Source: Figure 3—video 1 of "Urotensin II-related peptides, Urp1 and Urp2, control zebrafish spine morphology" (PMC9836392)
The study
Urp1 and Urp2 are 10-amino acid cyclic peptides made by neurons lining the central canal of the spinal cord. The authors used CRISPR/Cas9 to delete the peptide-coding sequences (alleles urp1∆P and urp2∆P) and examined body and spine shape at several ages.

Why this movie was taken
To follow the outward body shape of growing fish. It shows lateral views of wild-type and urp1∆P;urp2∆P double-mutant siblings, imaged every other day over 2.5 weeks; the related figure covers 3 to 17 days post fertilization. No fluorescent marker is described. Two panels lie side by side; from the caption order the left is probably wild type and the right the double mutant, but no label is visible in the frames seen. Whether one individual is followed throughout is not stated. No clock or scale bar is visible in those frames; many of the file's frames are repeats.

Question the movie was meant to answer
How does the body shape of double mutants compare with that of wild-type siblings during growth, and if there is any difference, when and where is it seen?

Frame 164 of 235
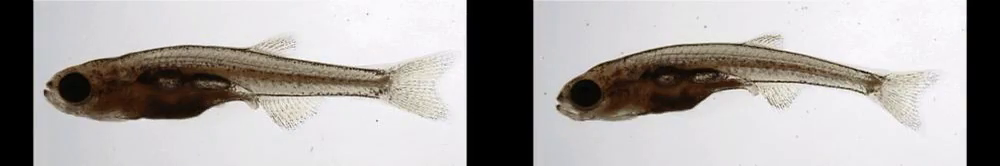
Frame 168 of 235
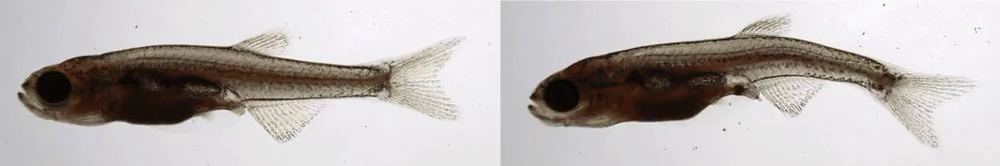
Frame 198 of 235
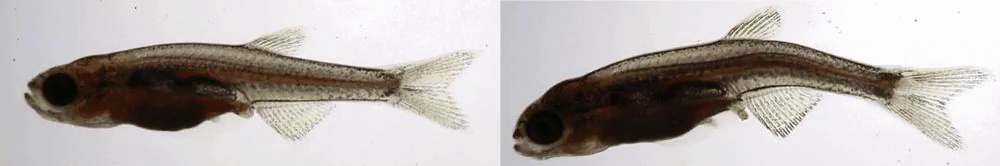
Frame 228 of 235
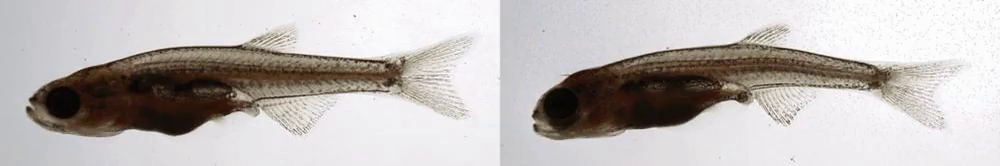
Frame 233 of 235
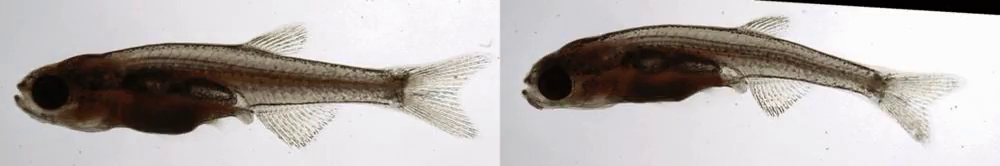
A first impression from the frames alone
A second form of curvature: wavy axes with a hump over the abdomen, a dip near the dorsal fin and a renewed tail-down turn. Most younger presumed mutants bend in one tail-down arc. At the last age several instead undulate, and the lengthwise stripes follow the back (frames 173, 186, 213, 226), so the axis itself is bent rather than only the outline. A simple loss of dorsal pull predicts one downward arc, so a dip needs something more: active compensation, uneven tension, or buckling of a growing axis. Net trunk-to-tail angle misses these fish, because opposite bends partly cancel. Wavy fish are not evident in the frames from about 15 days, so this form may appear within about two days, though with different individuals it could also be sampling.

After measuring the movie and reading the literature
Mutant fish backs turn wavy by day 17
In about 6 of 16 images of roughly 17-day-old zebrafish lacking two spinal-cord peptides, and in none of 16 wild-type images, the body axis bends in an S (hump, dip, then tail-down) rather than one downward arc, a shape the source paper already draws.

Three tests needed for the wider claim could not be run: following identified fish, imaging bone at 17 days, and comparing restrained with free posture. And the proposed sudden change between about 15 and 17 days is not established.

What is seen is simpler. Fish lacking Urp1 and Urp2 first sag tail-down. At about 17 days, in 6 of 16 mutant images and none of 16 wild-type images, the axis turns down, turns back over the rear abdomen and dorsal fin, then turns tail-down again. I traced the border beneath the dorsal muscle after straightening each image along its back. The count varies from 3 to 8 of 16 with smoothing, and 3 of 16 is not significant (p=0.23). A second method, using stripe orientation without tracing, again gives 6 versus 0; four images are shared, three with a dip in the trunk. Group averages agree: between 40 and 53% of length wild types turn +6.4±1.5 degrees and mutants -0.8±4.5. The outline shows a stronger front hump and a flattened, seldom truly concave, back before the fin.

Two parts of the first reading fail or weaken. Net angle does not miss these fish: wavy mutants turn 14.5-26.6 degrees against 9.4±2.0 in wild type, though larger dips lower it. And at about 15 days, when most mutants look like single arches, the pre-dorsal back is already flatter (p=0.02). The second method even checks of 9 mutants wavy there, against 1 of 9 wild types; I distrust it at younger ages, but it does not favour sudden onset.

Tilt does not explain the dip (rho -0.09). Pressing cannot be excluded, but alternation is present in bone at one month and in the 3-month double-mutant and receptor-mutant movies, not in the wild-type movie.

The source paper already holds the finding. Figure 3B draws arcs at 11-15 days and mostly wavy lines at 17. It shows multi-curved spines at one month and suggests that precaudal curves form then resolve or shift. Its Discussion likens the phenotype to accentuated natural curves, with a normal minor compensatory lordosis. What I add is a count and a position.

Best explanation, about 80%: an early stage of the multi-curve adolescent spine. Whether the counter-bend is buckling, muscle compensation or uneven tension is untested. Alternating curves with suggested compensation are known in farmed salmon. Confirmed but already plotted; low novelty.

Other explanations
1. Outline illusion from fin, belly or body depth (about 3%). Against: internal stripes undulate relative to the back edge; wild types score 0/16 in both methods.
2. Mounting tilt or pressing (about 7%). Tilt does not track dip size (rho -0.09, p=0.73), and alternation appears in bone at 1 mpf. In-plane pressing was not tested and cannot be excluded.
3. Momentary posture (about 5%). Against: dorsal-ventral bends resembling later bone curves. I found no immobilisation details in the passages read.
4. Apparent 15-to-17-day onset due to sampling or earlier subtle waves (about 50% for timing only). For: 9 versus 16 images, reduced pre-dorsal curvature at 15 dpf, method 2 calls. Against: Fig. 3B shows smooth arcs at 15 and waves at 17 dpf, five fish each.
5. Mechanisms (passive buckling, muscle compensation, uneven tension): not separable here.

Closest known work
Nearest: PMC9836392 (source, opened): same mutants and age, wavy traces plotted at 17 dpf, alternating spines at 1 mpf. Left as new: only a wave count (6/16 vs 0/16) and an approximate position (0.40-0.60 of length).
PMC7674505 (Chinook salmon, opened): alternating lordosis-kyphosis head to tail, vertebral anomalies secondary, compensation suggested; different species and age, cause uncertain.
PMC11466456 (rpgrip1l, opened): slight tail-up bend, then severe curvature; similar progression, opposite first direction, three-dimensional.
PMC7240301 (sspo, opened): adult dorsal-ventral curvature; no juvenile wave timing in passages read.
PMC7012607 (notochord vacuoles, abstract only): loss of vacuoles that absorb compressive bone growth curves the spine; relevant to buckling, different lesion.
Gaillard et al., the companion study cited by the source, was not found, so not checked.

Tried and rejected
Minimum-path tracing of the dark stripe jumped between parallel lines. Post-anal midline and early-age outlines failed; the two youngest size classes gave unusable lengths. Dorsal-edge curvature between 0.5 and 0.7 rejected (fin base artefact in both genotypes). Counting any negative dorsal-edge curvature before the fin is uninformative at 17 dpf (16/16 WT positive). Border-trace wave counts at 15 dpf and younger rejected for line jumps; orientation-based counts at those ages contradict the visible arches and also flag wild types, so not used, but they do not support sudden onset. The claim that net angle misses wavy fish rejected. Not possible here: following identified fish, bone staining at 17 dpf, free-swimming versus anaesthetised posture.

